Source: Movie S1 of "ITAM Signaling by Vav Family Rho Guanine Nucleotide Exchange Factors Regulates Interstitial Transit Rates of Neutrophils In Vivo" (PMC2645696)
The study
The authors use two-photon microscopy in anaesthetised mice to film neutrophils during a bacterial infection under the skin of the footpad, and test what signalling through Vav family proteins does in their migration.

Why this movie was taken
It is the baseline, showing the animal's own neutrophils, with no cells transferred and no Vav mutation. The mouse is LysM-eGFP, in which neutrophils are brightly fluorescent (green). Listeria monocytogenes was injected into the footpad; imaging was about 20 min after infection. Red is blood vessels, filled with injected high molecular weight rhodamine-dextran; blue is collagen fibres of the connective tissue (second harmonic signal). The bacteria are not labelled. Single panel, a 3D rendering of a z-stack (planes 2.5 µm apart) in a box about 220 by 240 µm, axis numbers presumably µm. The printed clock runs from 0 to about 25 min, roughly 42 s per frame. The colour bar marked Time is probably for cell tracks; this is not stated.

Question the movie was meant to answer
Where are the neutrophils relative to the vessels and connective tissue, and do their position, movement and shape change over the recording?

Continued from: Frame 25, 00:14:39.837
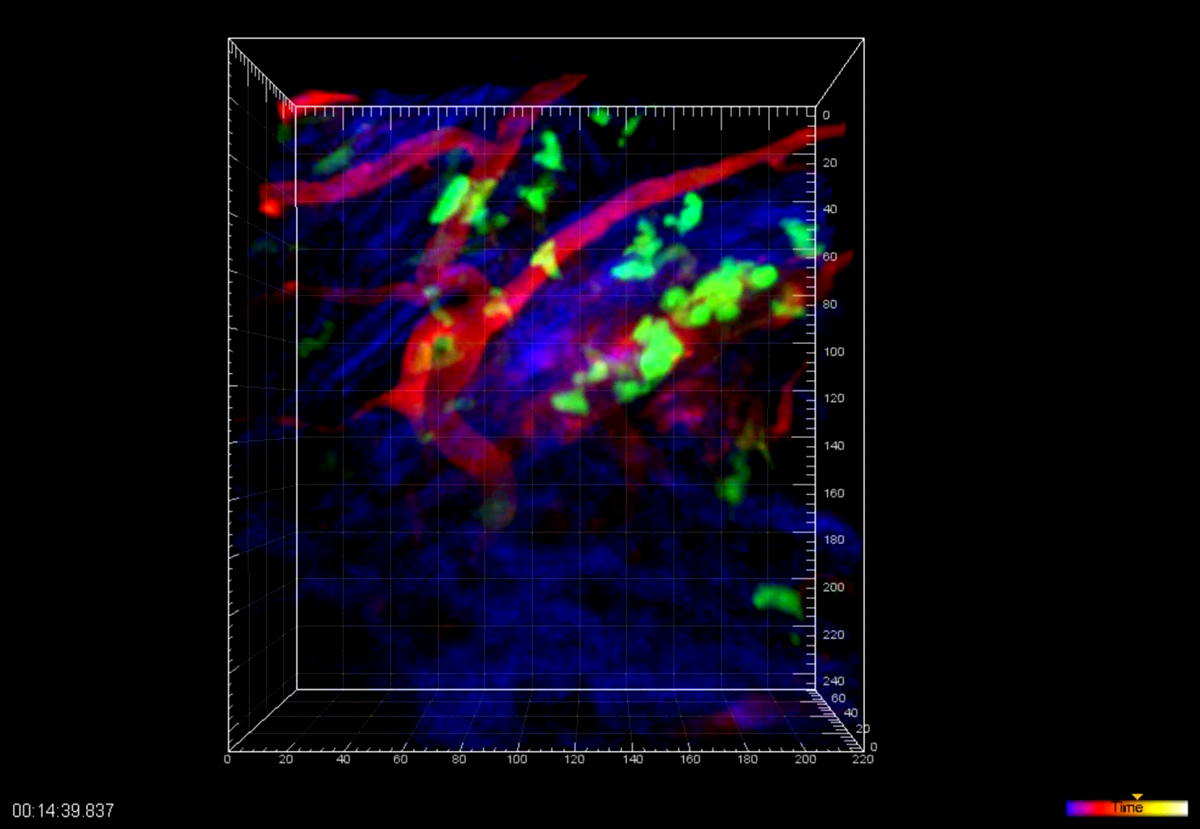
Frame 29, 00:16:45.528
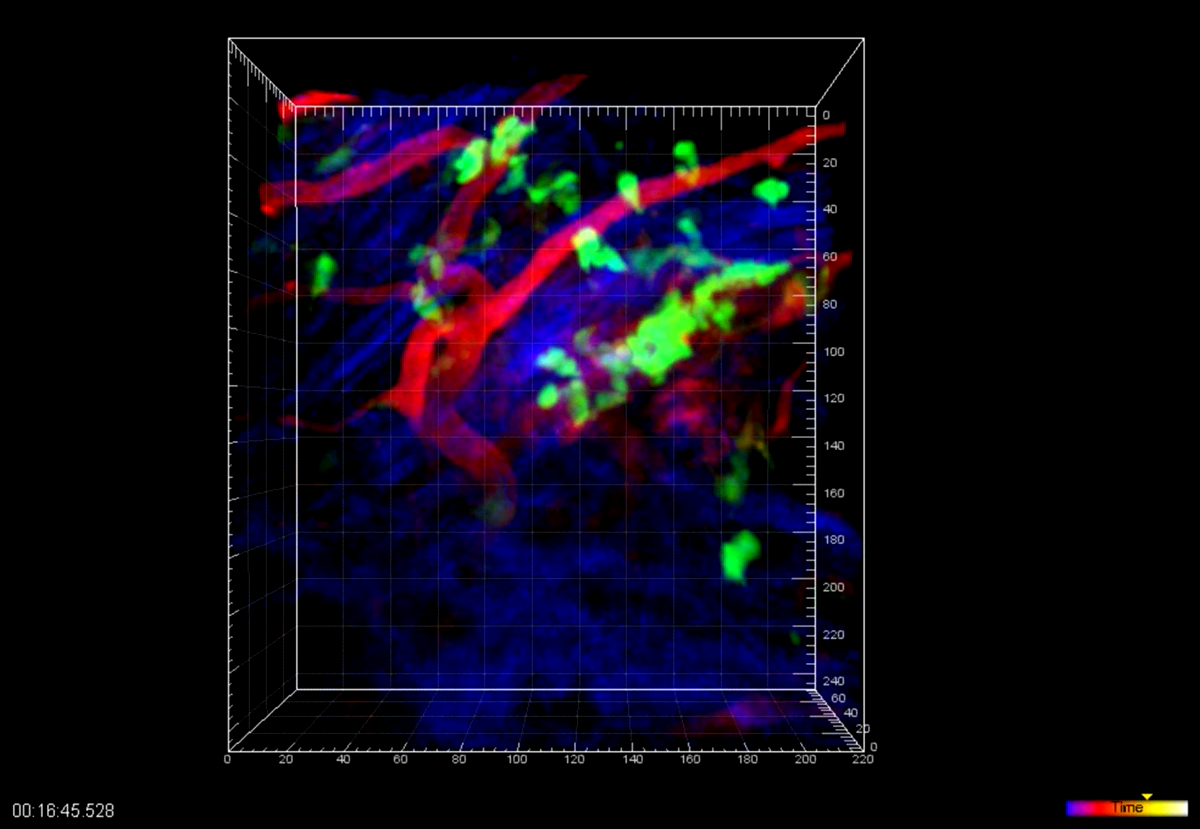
A second, smaller group of neutrophils is now leaving the venule's far end and passing the slender vessel at separate points. Two that were in the intervening collagen reached it, overlapped it briefly and are emerging beyond, about 20-25 µm in two minutes. A third stretched, compacted and has just arrived. Repeated short transits strengthen the case for crawling around this vessel toward a shared cue beyond it.

The mid-venule cells have merged in projection with the far-end cluster, which has thinned to a narrow strand as the middle grew denser. Redistribution along the venule could therefore supply some of the latest growth of the row, though recruitment from blood remains possible. At the lower end, packed neutrophils fanned out into separate bodies.

Past the slender vessel, the elongated body and its companion crawled along the next vessel, which may act as a track. The late entrant lengthened, then turned about 90° toward the venule, so neutrophils can repolarise quickly. The dim cells beyond the venule stayed put, and one now carries more dextran signal than its surroundings with its eGFP unchanged. That suggests uptake of dextran by a resident phagocyte; in mouse ear skin, perivascular macrophages take up circulating high-mass dextran, although that subset lacked a LysM-driven reporter (PMC4961461).

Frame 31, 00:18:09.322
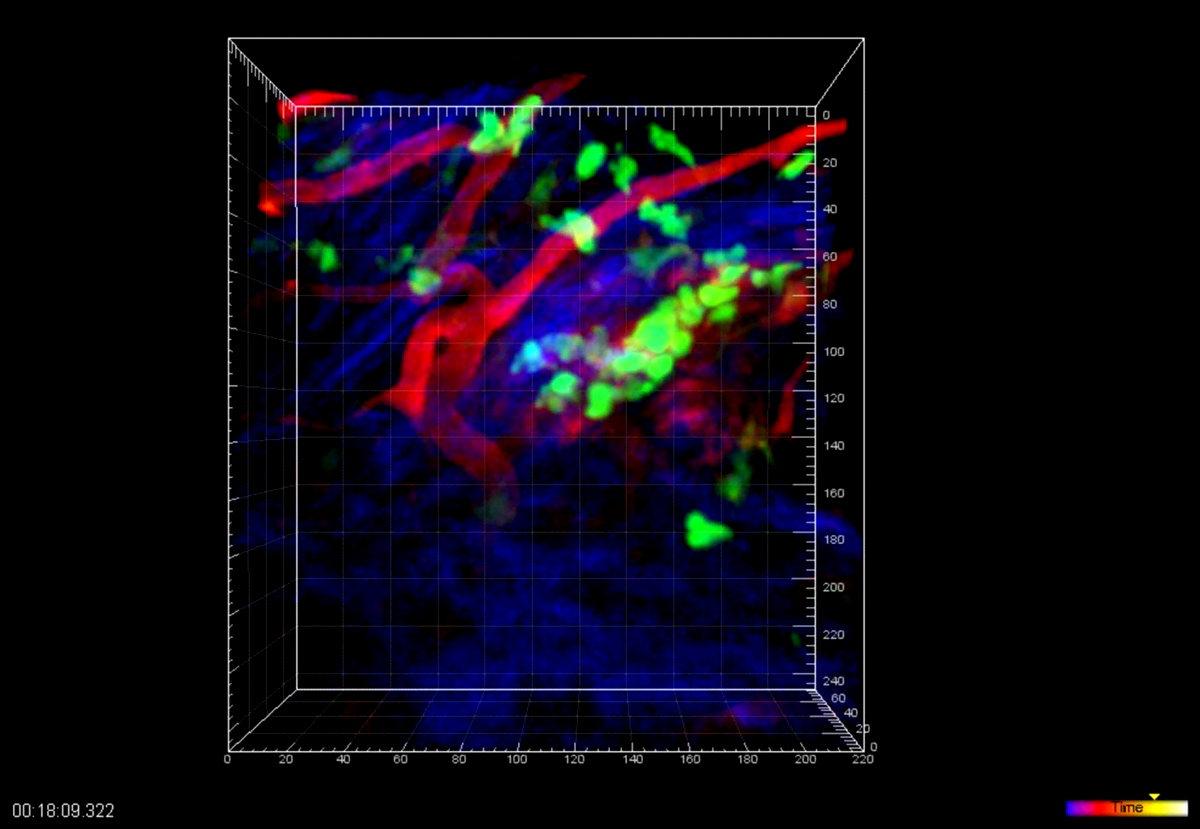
The second group is now completing its passage of the slender vessel, and the transits differ in tempo. Two neutrophils that overlapped the vessel are clear of it; one elongated in the collagen, its narrow end toward the vessel, as in a cell dragging its rear. The cell that had just arrived still straddles the vessel after 84 s, with a lobe spread on the far side, so some pause, perhaps adhering or squeezing past. Others are closing in from the venule side, one now abutting the vessel farther along.

Along the venule, the fused mass and its thin far-end strand have resolved into many rounded, tightly packed bodies. The strand was therefore probably several touching neutrophils, and the row remains a dense reservoir while cells at its lower end spread into collagen. Whether they are luminal or perivascular is still unresolved.

The late entrant travelled another 15-20 µm but did not keep its new heading. It first continued toward the venule, then swung most of the way back to the direction in which it had entered, broad in front and tapered behind. Its turn was therefore brief, as in a cell re-testing its surroundings rather than locked onto the venule. The pair on the next vessel continued along it.

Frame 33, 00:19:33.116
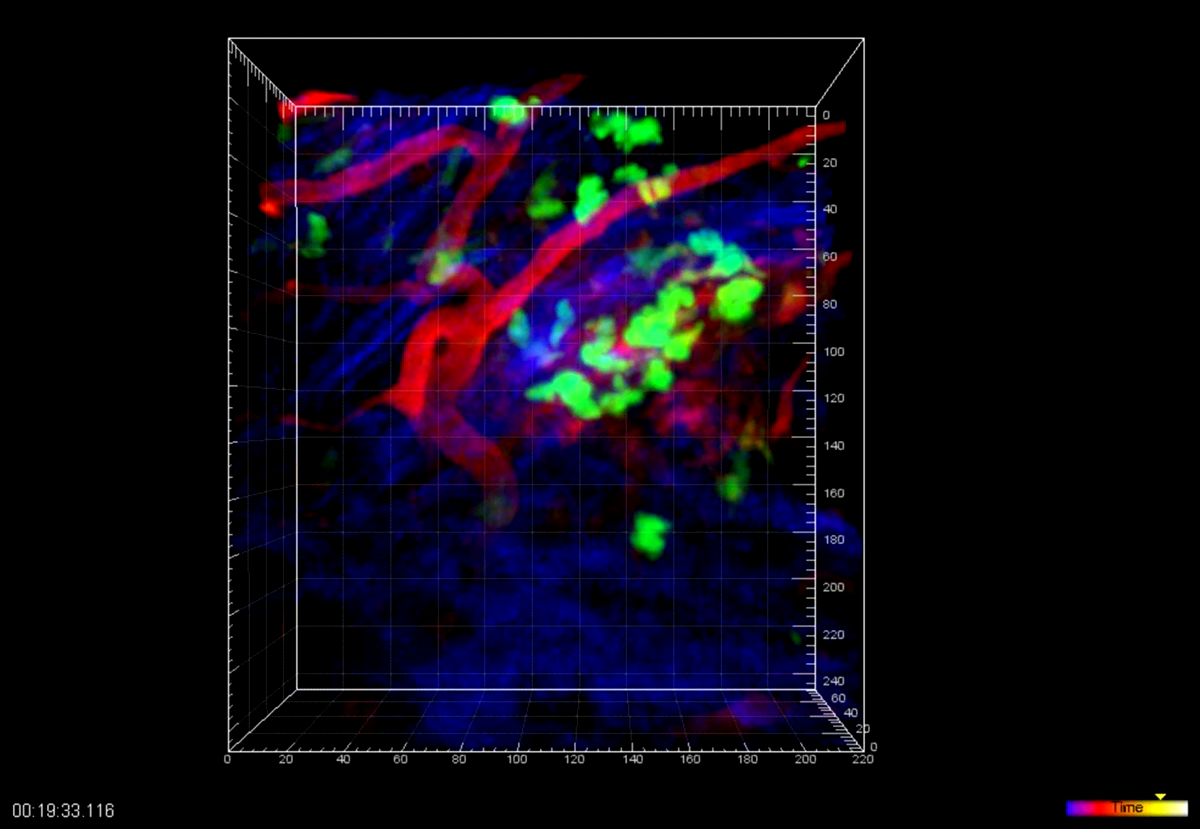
The neutrophils held up at the slender vessel are finishing their passage, so the earlier pause was a delay, not an arrest. The straddling cell narrowed to a tail over the vessel, then drew it in and now sits compact on the far side. Front anchorage followed by actomyosin contraction at the rear would explain that order. The neighbour closing in from the venule side now lies across the vessel in two bands with dextran showing between, and bodies beyond it; this may be one split cell or several. The cells ahead moved farther into the tissue and now touch.

Along the venule, the packed row is loosening into clumps with dextran visible between them. Two dimmer cells at its lower end elongated toward the slender vessel, and far-end cells spread into collagen, so the reservoir still feeds the tissue.

The late entrant covered over 20 µm, elongating then compacting, and held its restored heading, which leads past the venule's lower end rather than straight at it. The pair on the next vessel converged to one visible body at the volume's edge, so one may have left.

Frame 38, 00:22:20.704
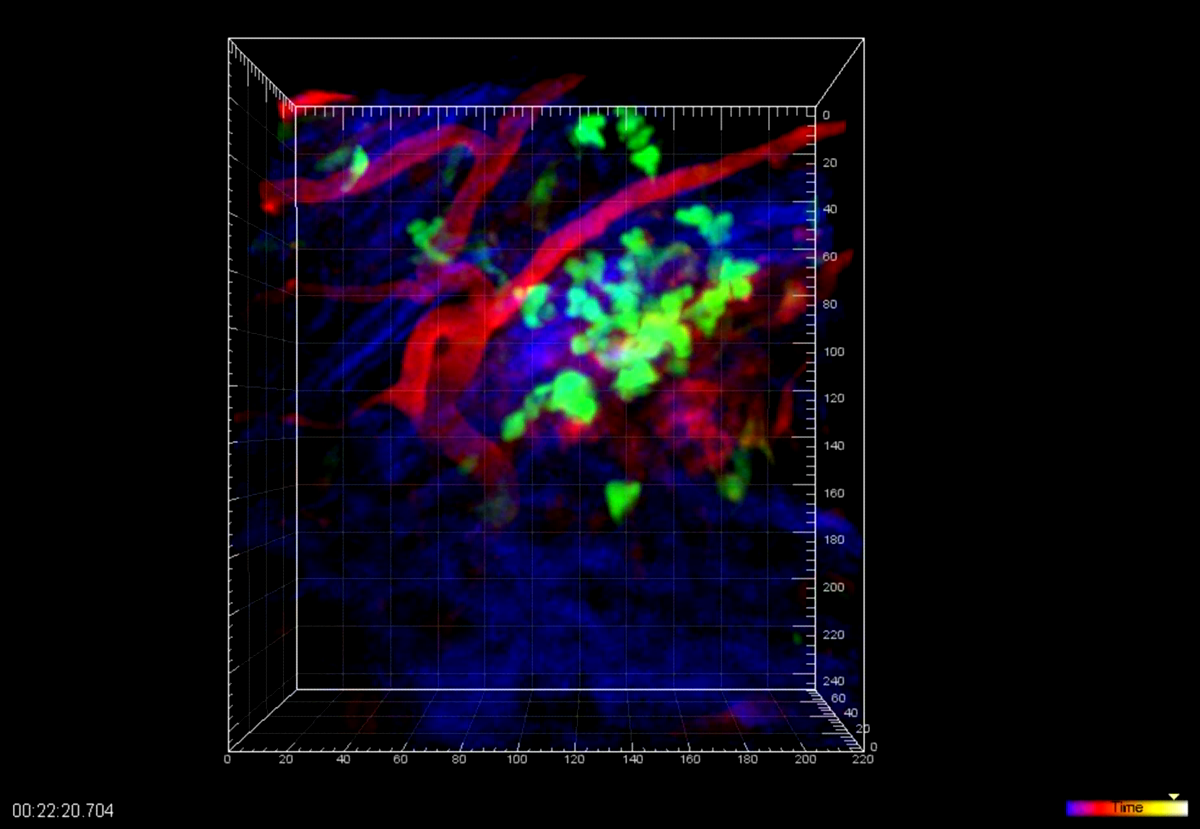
Neutrophils are spreading from the mid-venule into the collagen toward the slender vessel, forming a third wave: the narrow row has broadened into a fan of lobed, separate bodies. Movement up from deeper tissue may add to it, and emigration from blood is still unresolved.

Crossings continue at two places. One neutrophil abutted the slender vessel, straddled it 42 s later and was beyond it after another 42 s, about 20 µm in all. Farther along, a dim cell overlapped the vessel for about as long, then a faint body appeared on the far side, probably the same cell crossing deeper. Another has just arrived there.

The lower-end cells have separated from the row, one trailing out as a thin process or neighbour. Past the slender vessel, a cell crawled about 30 µm onto the next vessel, while the remaining member of the earlier pair left the volume.

The late entrant slowed to roughly 15-20 µm in nearly three minutes, spreading, rounding and then tapering. It has turned again and now heads toward the venule's lower end, so its guidance remains changeable.

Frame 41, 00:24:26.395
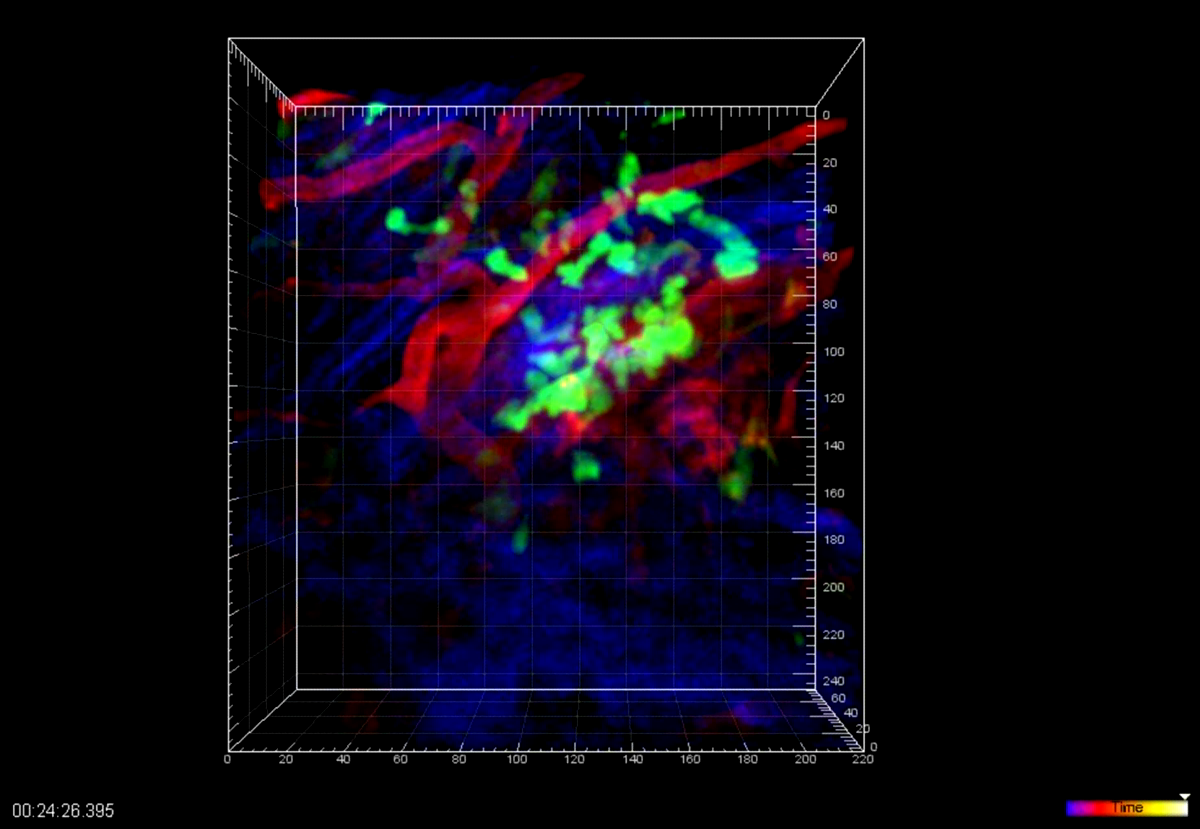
The third wave has pulled away from the venule and is now passing the slender vessel. Collagen has opened between these neutrophils and the dense row, and the venule's far end is largely cleared, its cells strung out toward the slender vessel. Near that vessel's lower part, one neutrophil abutted it, overlapped it and lay compact beyond. Farther along, another spread a lobe across and gathered beyond with a narrow rear still over the vessel, again consistent with a pulling front and contracting rear. Dimmer cells still overlap it, probably at another depth.

The lower-end cells rejoined the row in projection, so their separation was temporary. Leading cells left the volume, while one near the next vessel stretched into a dumbbell, or is two touching cells.

The late entrant moved about 20 µm toward the venule's lower end, dimming as if changing depth. A faint newcomer crawled the opposite way, so guidance is a bias, not uniform. Waves keep leaving the crowded venule, but whether blood replenishes it remains unresolved.

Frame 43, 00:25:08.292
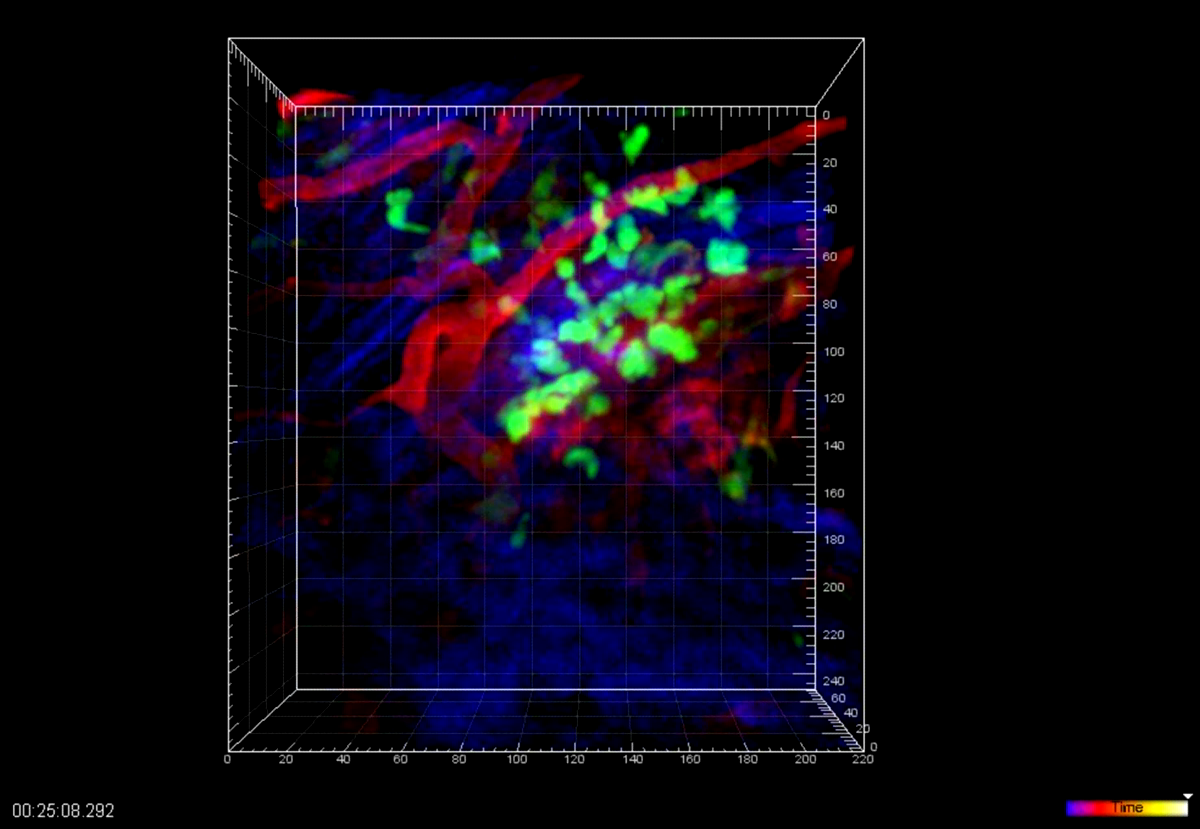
The venule's neutrophil reservoir is breaking apart as the third wave moves on. Within 42 s the dense row has opened into clumps with dextran and collagen visible between them, and its collagen-side cells have become separate bodies. Since the clumps loosen in several directions, independent crawling explains this better than movement as one sheet.

At the slender vessel, neutrophils overlap the wall at several points, including the far-end group that lay alongside it. Two cells already across moved about 10 µm farther into tissue. The "dumbbell" near the next vessel now looks like one cell: its rear lobe has thinned to a tail, as if being pulled in by actomyosin. The long body near the far end resolved into two, so it was probably two cells in tandem.

The late entrant curled into a crescent and barely advanced, perhaps reorienting. The dim cells beyond the venule stayed put. At the recording's end, neutrophils are still dispersing, but the crossing from blood remains unseen.

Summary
In infected tissue generally, neutrophils arrest on activated venule walls, cross them, then crawl through matrix by extending an actin-driven front and contracting the rear. Here, about 20 minutes after *Listeria* injection, neutrophils already lined a probable venule at 0:00. By 4:53 the row was breaking up, and cells had entered the collagen and reached or passed a slender neighbouring vessel, commonly moving roughly 10 µm/min, with brief faster runs. They stretched, compacted and drew in narrow tails. By 14:39 much of that first group had moved on, yet the mid-venule was crowded again. A second, smaller group passed the slender vessel from about 15 to 20 minutes; a third, larger one fanned out from 22:20 and was still dispersing at 25:08. Some cells paused or turned, and a few went against the main direction. The far-end cluster did not shrink during the main refilling, and total eGFP-covered area rose by roughly a third between 9:46 and 22:20, so redistribution along the visible venule is unlikely to explain it all. Recruitment from blood, ascent from deeper tissue or entry from beyond the volume could supply the rest. The movie does not show which.

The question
Partly answered. Neutrophils concentrate along one probable venule, with others in collagen or overlapping slender vessels (0:00). Position, movement and shape clearly change: dispersal shows at 4:53, repopulation at 14:39, a loosening row at 19:33, and scattered, lobed, tailed or crescent-shaped cells at 25:08. The main vessels shift only a few micrometres over the whole recording, so the cells are migrating. Most movement runs from the venule toward and past the slender vessel, but not all. The projection does not show whether cells are inside, within or outside vessel walls, and no crossing from blood is resolved. Diffuse dextran beyond the venule brightened between about 7 and 25 minutes while the outlined vessels did not, which fits slow plasma leakage, although a change in depth could contribute. Distances are estimates in projection, and crowded cells cannot be tracked reliably; eGFP area is not a cell count.

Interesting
First, neutrophils left in surges: the collagen between the vessels was fullest near 4 minutes and after 22 minutes, with a lull near 11 and only a small group between, and the mid-venule refilled meanwhile. Recruitment may be pulsed, or a gradually filled reservoir may be released by a signal; I am fairly sure of the refilling, unsure of its source. Photoconverting venule cells, with an endothelial label and faster imaging of optical sections, would separate these.

Second, many neutrophils passed the slender vessel without staying, so it is probably neither their exit site nor their target. A cue beyond it or collagen architecture could guide them. I am moderately confident in the bias, not its cause. Fluorescent *Listeria*, sterile-injection controls, chemokine-receptor blockade and tracks compared with fibre orientation would test it.

Third, a neutrophil that entered at the volume's edge, perhaps one that had left there minutes before, turned about 90° toward the venule by 16:45, swung back by 18:09, and turned again toward the venule's lower end after about 20 minutes. It might sense signals from clustered cells, since neutrophil clusters in other settings recruit distant cells through LTB4 (PMC9038224), but one wandering cell could do this by chance. Tracking many cells with LTB4-receptor blockade would tell.

Fourth, one dim, stationary eGFP-positive cell beyond the venule gained dextran signal above its surroundings from about 15 minutes. It is probably a resident phagocyte taking up dextran; I am moderately confident, and a macrophage marker would test it.

